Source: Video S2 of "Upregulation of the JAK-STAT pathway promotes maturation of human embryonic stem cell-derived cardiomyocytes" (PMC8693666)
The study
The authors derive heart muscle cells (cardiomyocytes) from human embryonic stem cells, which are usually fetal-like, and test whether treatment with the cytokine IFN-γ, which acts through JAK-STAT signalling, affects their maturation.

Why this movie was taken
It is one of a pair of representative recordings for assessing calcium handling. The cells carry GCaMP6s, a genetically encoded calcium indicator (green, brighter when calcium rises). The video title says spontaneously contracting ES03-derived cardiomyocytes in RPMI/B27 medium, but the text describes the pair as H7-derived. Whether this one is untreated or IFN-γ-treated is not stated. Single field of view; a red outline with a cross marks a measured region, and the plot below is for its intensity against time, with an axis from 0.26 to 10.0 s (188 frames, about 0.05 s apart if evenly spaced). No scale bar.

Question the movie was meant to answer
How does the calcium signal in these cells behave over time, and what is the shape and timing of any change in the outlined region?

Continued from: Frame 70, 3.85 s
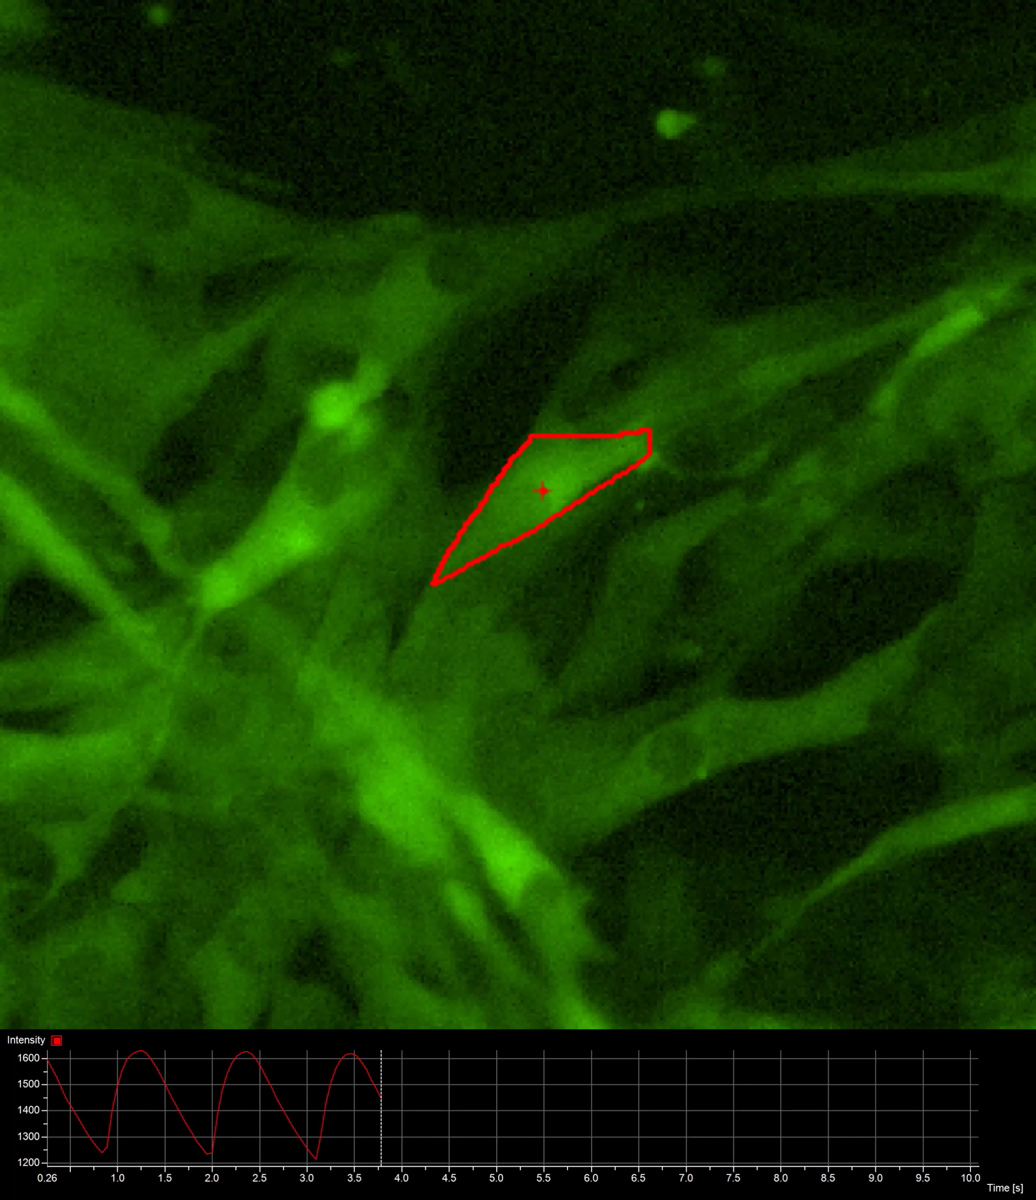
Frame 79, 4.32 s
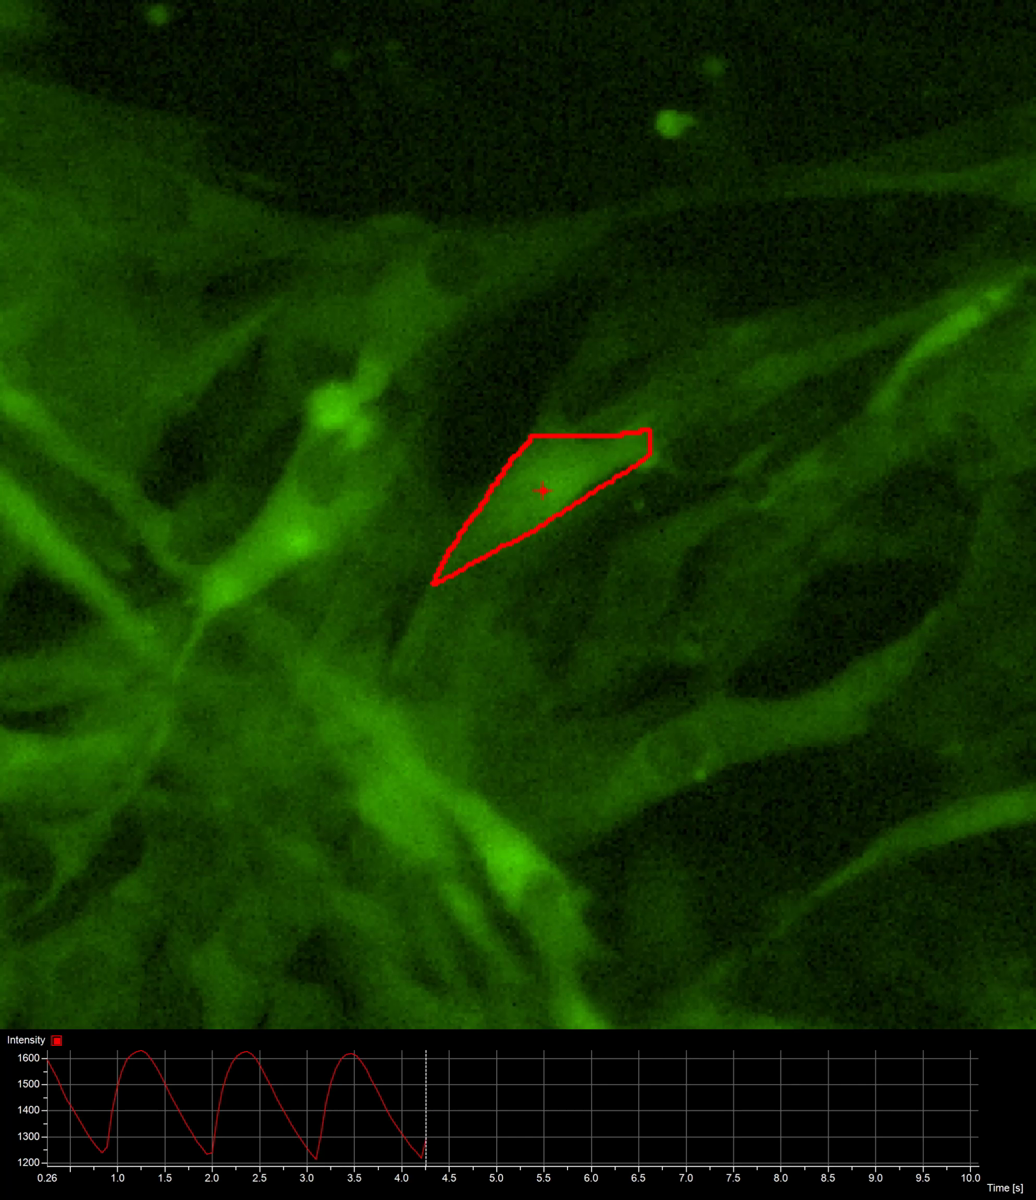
The cardiomyocytes finish clearing calcium from the third beat and, in the last instant, start the next one. In the outlined cell, GCaMP6s falls from about 1,455 to a trough near 1,220 at 4.2 s, then turns up to roughly 1,270. The trough comes 1.1 s after the last, so pacing holds. Its depth matches the previous trough, so the drop seen there did not continue. The fall slows a little after 4.0 s, as expected when less calcium is left to remove or to leave the sensor, but there is still no plateau.

The thin process beside the cluster sharpens within about 0.1 s of the trough, as spindle cells elsewhere shift and sharpen too, while fluorescence is still low. The cells had lain still for the last 0.2 s or so of the decline, so this movement marks a new contraction, and the network is already shortening at the foot of the transient. Cytosolic calcium has probably reached troponin faster than GCaMP6s reports it.

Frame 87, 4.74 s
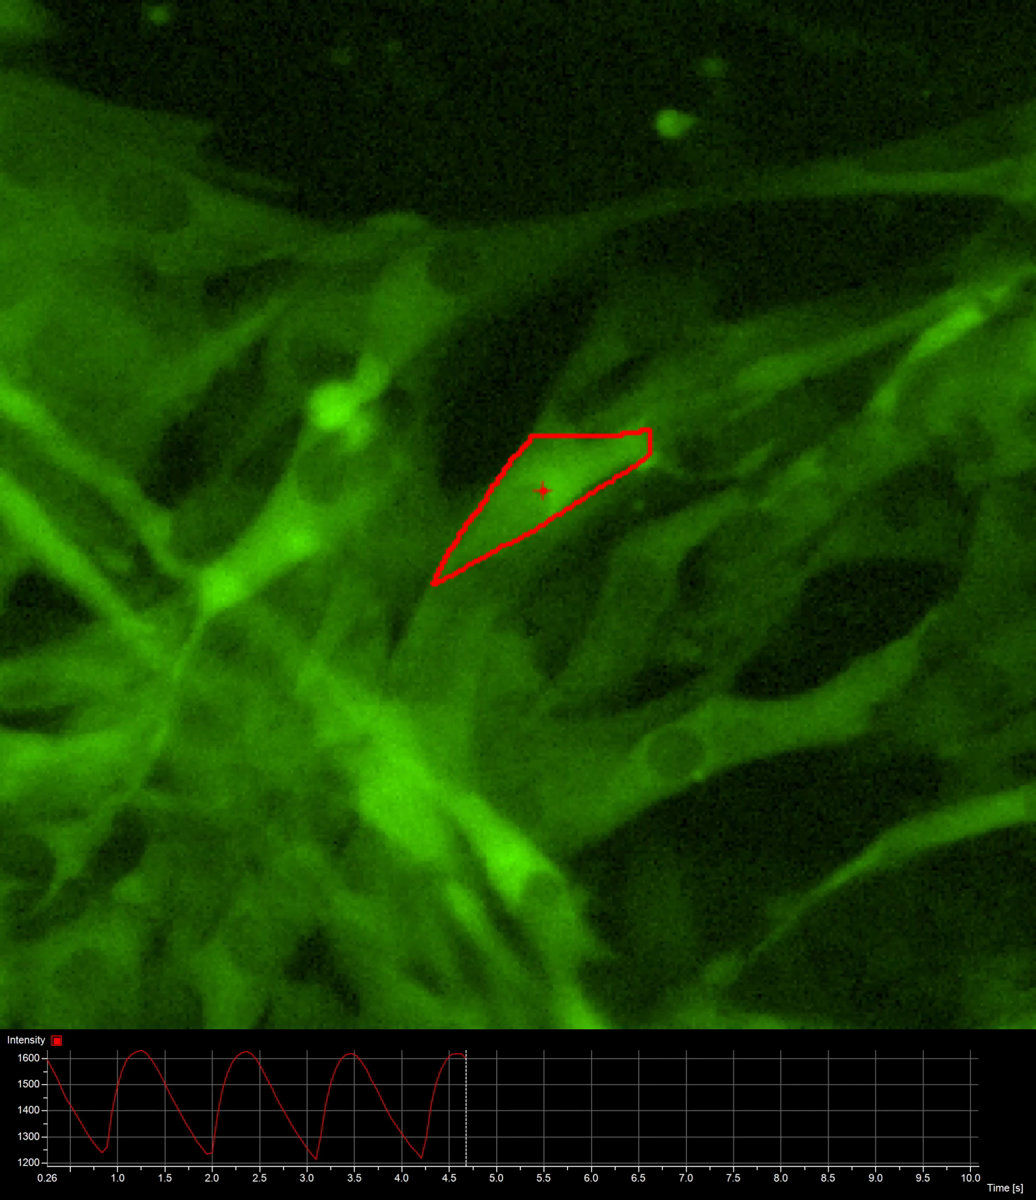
The cardiomyocytes complete their fourth full upstroke and hold their cytosolic calcium signal near its maximum. In the outlined cell, GCaMP6s rises from about 1,220 at 4.2 s, does most of its climbing by about 4.4 s, then slows, stays near 1,615-1,620 from roughly 4.5 to 4.6 s and has just begun to fall at the trace's end near 4.7 s. The flat top may mean that removal by SERCA and the exchanger now roughly offsets entry and release, but the slow sensor would also round it off.

The peak again comes about 1.1 s after the last, so pacing stays regular. Successive peaks have slipped only about 10 units in total, too little to separate weaker release from bleaching or movement.

Neighbouring cells brighten together while the isolated round body stays steady. The thin process beside the cluster is sharp early in the rise and softens while fluorescence is still high. Cells across the field move the same way: displacement is greatest 0.1-0.2 s after the trough and has fallen by about half at the fluorescence peak. Relaxation is therefore under way before the reported calcium falls, consistent with sensor lag.

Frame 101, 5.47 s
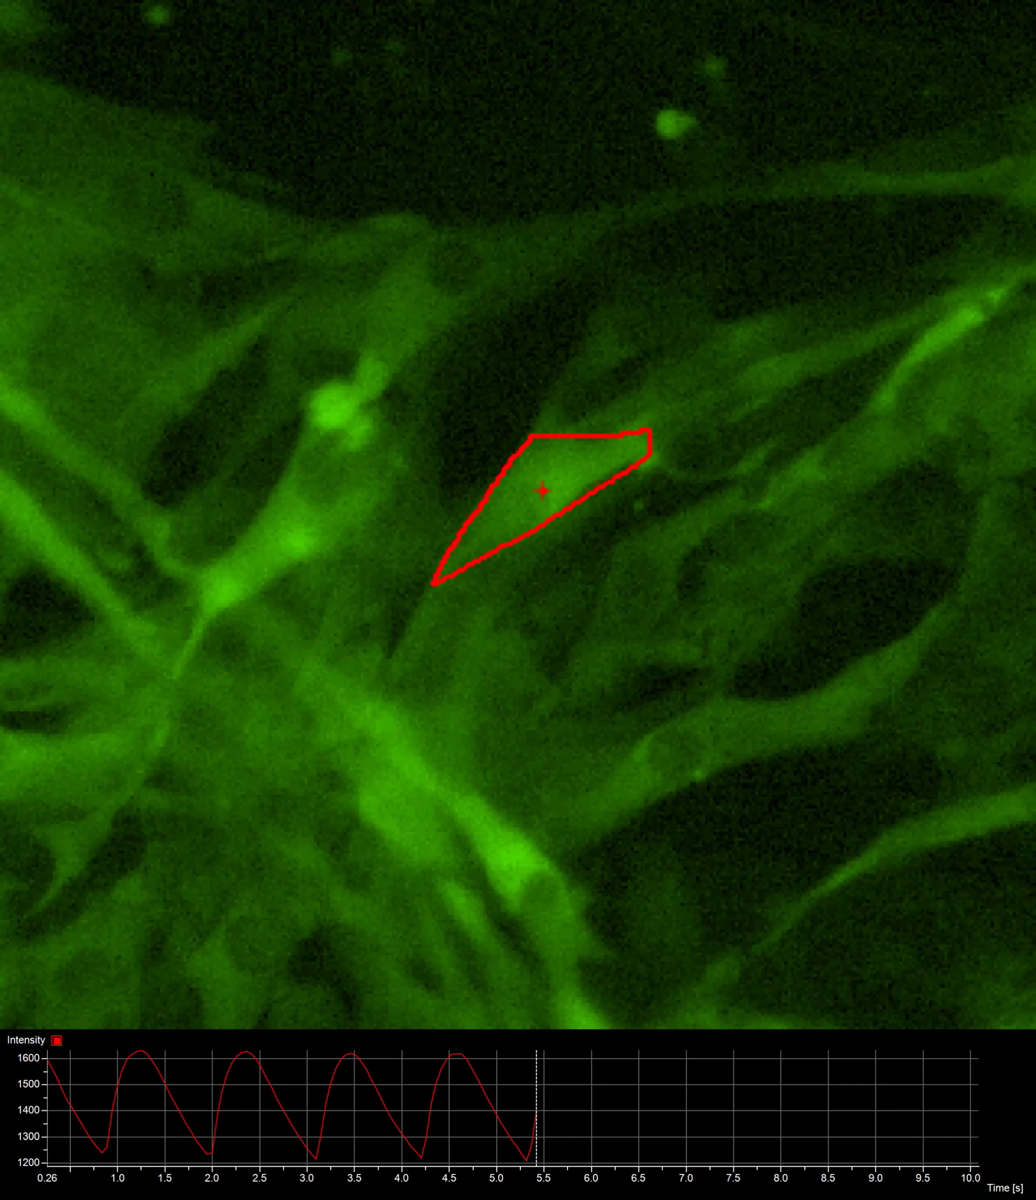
The cardiomyocytes clear calcium from their fourth full beat and then launch the fifth. In the outlined cell, GCaMP6s leaves its plateau near 4.65 s, falls to about 1,215 by 5.3 s, then jumps to roughly 1,400 by 5.42 s. It regains nearly half the transient in about 0.1 s, whereas the fall took about 0.7 s. That asymmetry fits channel opening and reticulum release delivering calcium quickly, with SERCA and the exchanger removing it more slowly, though slow unbinding from the sensor exaggerates the difference.

Troughs remain 1.1 s apart, with no resting plateau. Peaks and troughs have both slipped slightly since the early beats, while the rise stays near 400 units, so calcium handling need not have changed. The isolated round body keeps its brightness, so movement is at least as good an explanation as bleaching.

Cells across the network dim and rebrighten together. The thin process beside the cluster stays soft through the trough, then is crisp only halfway up the rise, again consistent with shortening before GCaMP6s peaks.

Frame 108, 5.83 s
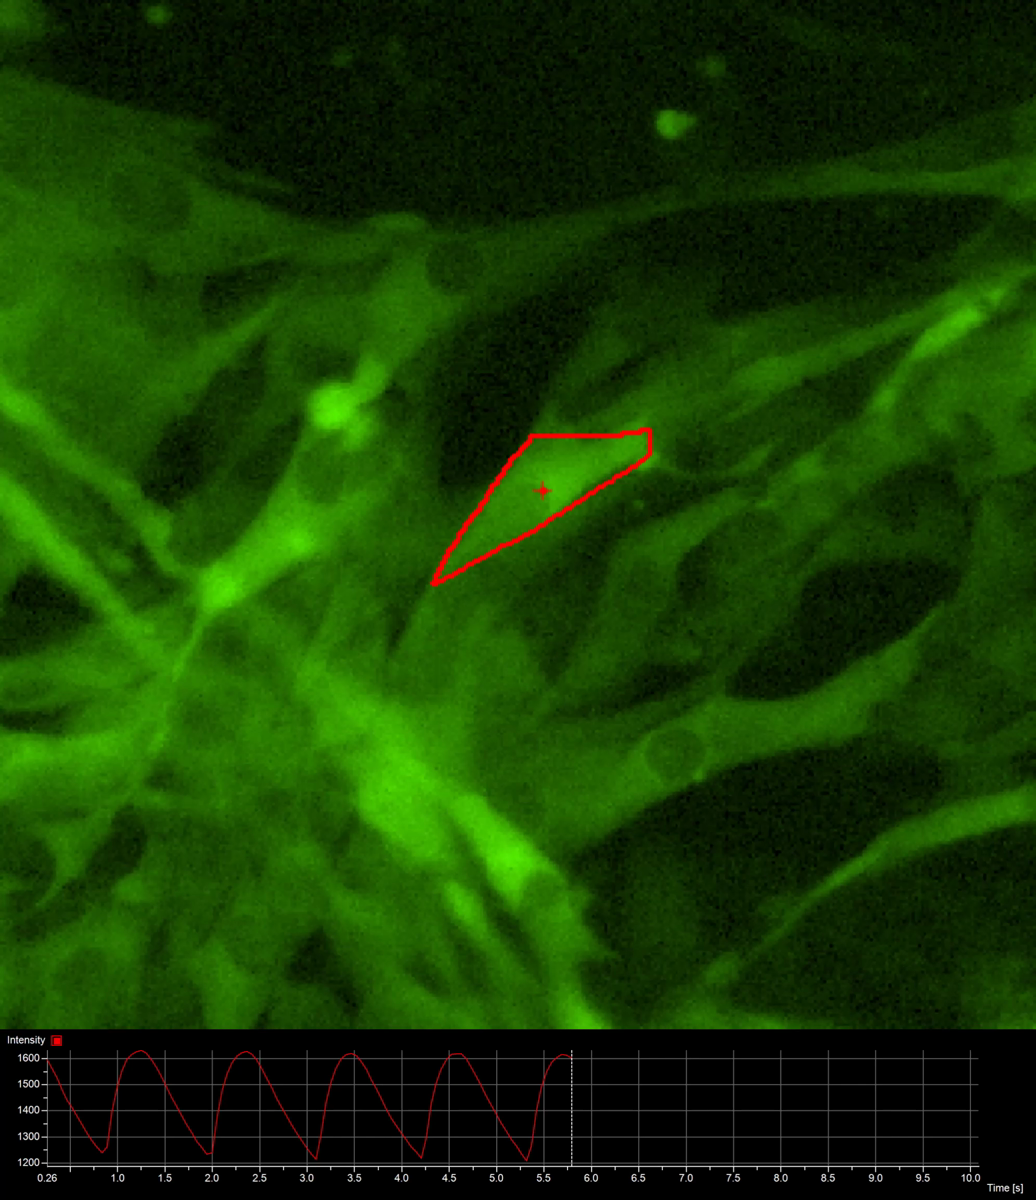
The cardiomyocytes complete the upstroke of their fifth full beat and reach the turn from filling the cytosol to clearing it. In the outlined cell, GCaMP6s climbs from about 1,400 at 5.42 s to a rounded peak near 1,615 at about 5.7 s, then just begins to fall. The first half of the rise took about 0.1 s and the second nearly 0.3 s. Calcium entry and reticulum release are probably front-loaded, with SERCA and the exchanger then catching up, although slow binding by GCaMP6s would also stretch the late rise.

The peak comes about 1.1 s after the last and at almost the same height, so rhythm and transient size remain stable.

Neighbouring cells brighten together while the isolated round body stays steady. The thin process beside the cluster, crisp on the upstroke, looks softer by 5.83 s while fluorescence is still near its maximum. This strengthens the hint at 4.74 s that relaxation starts before the sensor reports much calcium loss, if focus follows shortening.

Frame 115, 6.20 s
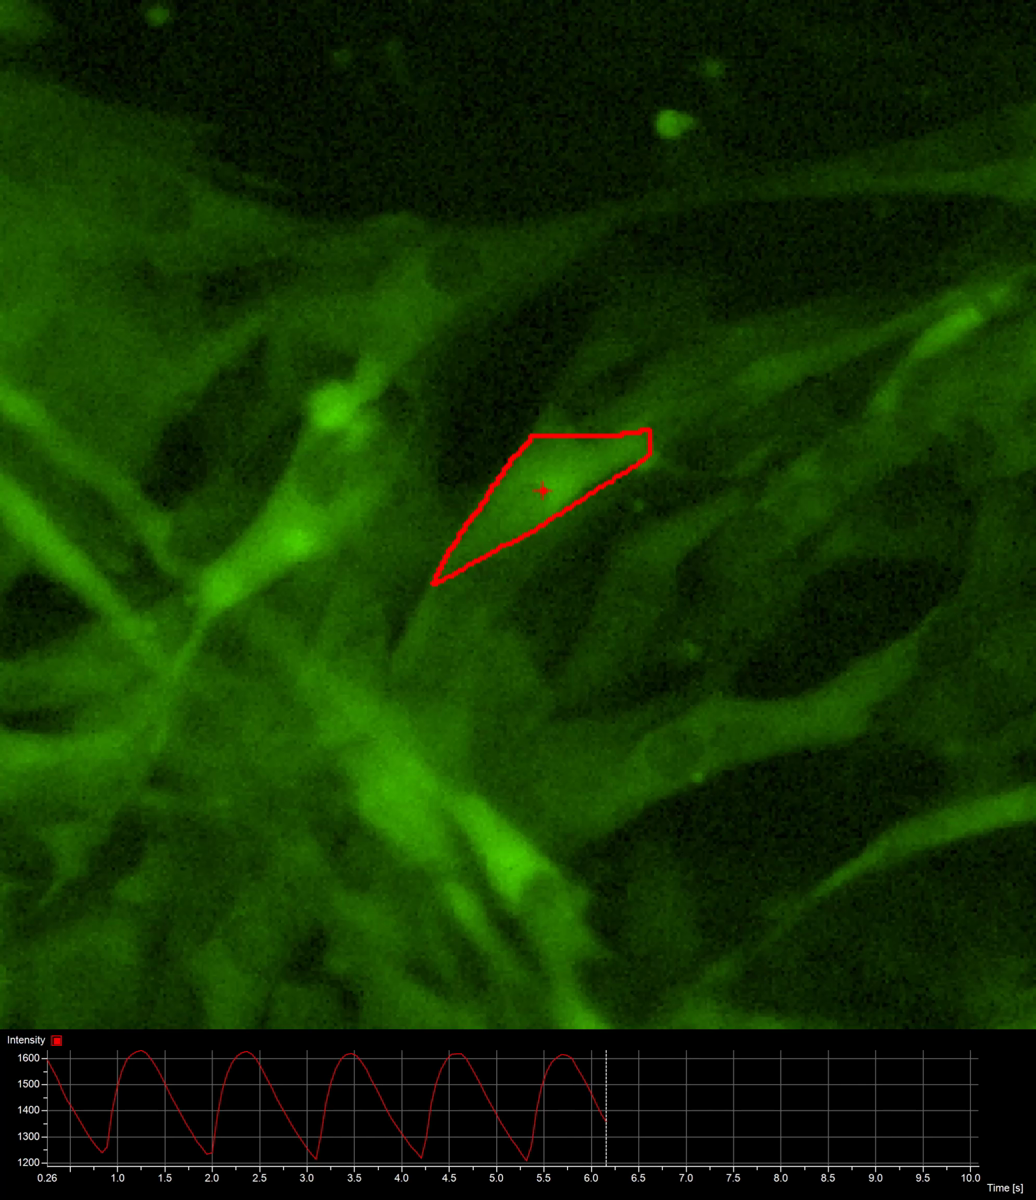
The cardiomyocytes are now in the fast middle stretch of clearing calcium from their fifth full beat. In the outlined cell, GCaMP6s falls from about 1,605 to 1,360 in under 0.4 s, giving back nearly two-thirds of the transient. The fall starts gently at the rounded peak, then settles into a steady slope like that of earlier beats. Early on, residual entry and release probably still offset SERCA and the sodium-calcium exchanger; once they fade, removal dominates. The signal halves about 0.37 s after its peak, close to the 0.35 s that purified GCaMP6s needs to lose its calcium signal at 37 °C (PMC5138832), so the slope may mostly report the sensor and is a weak measure of pump speed.

Cells across the network dim together while the isolated round body stays steady, so the shared beat is also ending almost synchronously. Nuclear outlines and the lower part of the thin process fade gradually, and the cells slide back over the same interval, losing the last third or so of their contraction and coming close to rest. The softening is therefore movement as well as dimming, and relaxation is nearly finished while the sensor is still mid-fall.

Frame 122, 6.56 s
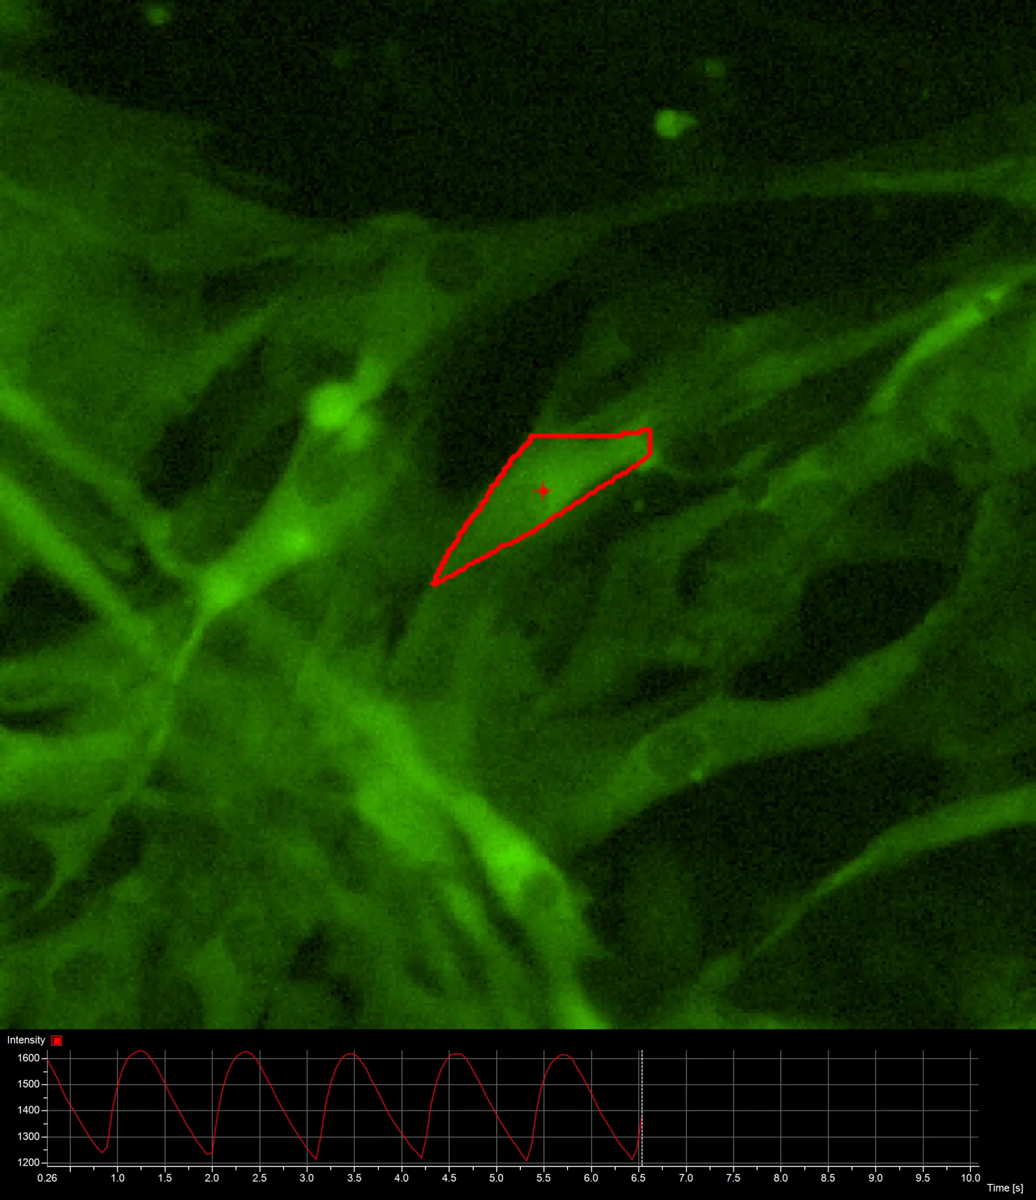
The cardiomyocytes finish clearing calcium from their fifth full beat and start the sixth. In the outlined cell, GCaMP6s falls from about 1,360 to a trough near 1,220 at 6.43 s, then climbs to roughly 1,370 within about 0.1 s. Calcium entry and reticulum release have probably refilled in that time what SERCA and the exchanger took over 0.25 s to remove, though slow unbinding from the sensor prolongs the fall.

The trough again comes 1.1 s after the last, and is no deeper, so any downward drift is slow; coarse sampling of such a sharp turn could also shift trough values slightly.

Cells across the network brighten together. The cells lie still through the end of the decline. The thin process starts to sharpen by about 6.48 s, while its surroundings are still near their dimmest, and is crisp by 6.54 s as spindle cells shift and nuclear outlines sharpen too. By then displacement is already at its full size. Brightness alone cannot explain that early movement, so the cells are shortening near the foot of the transient.

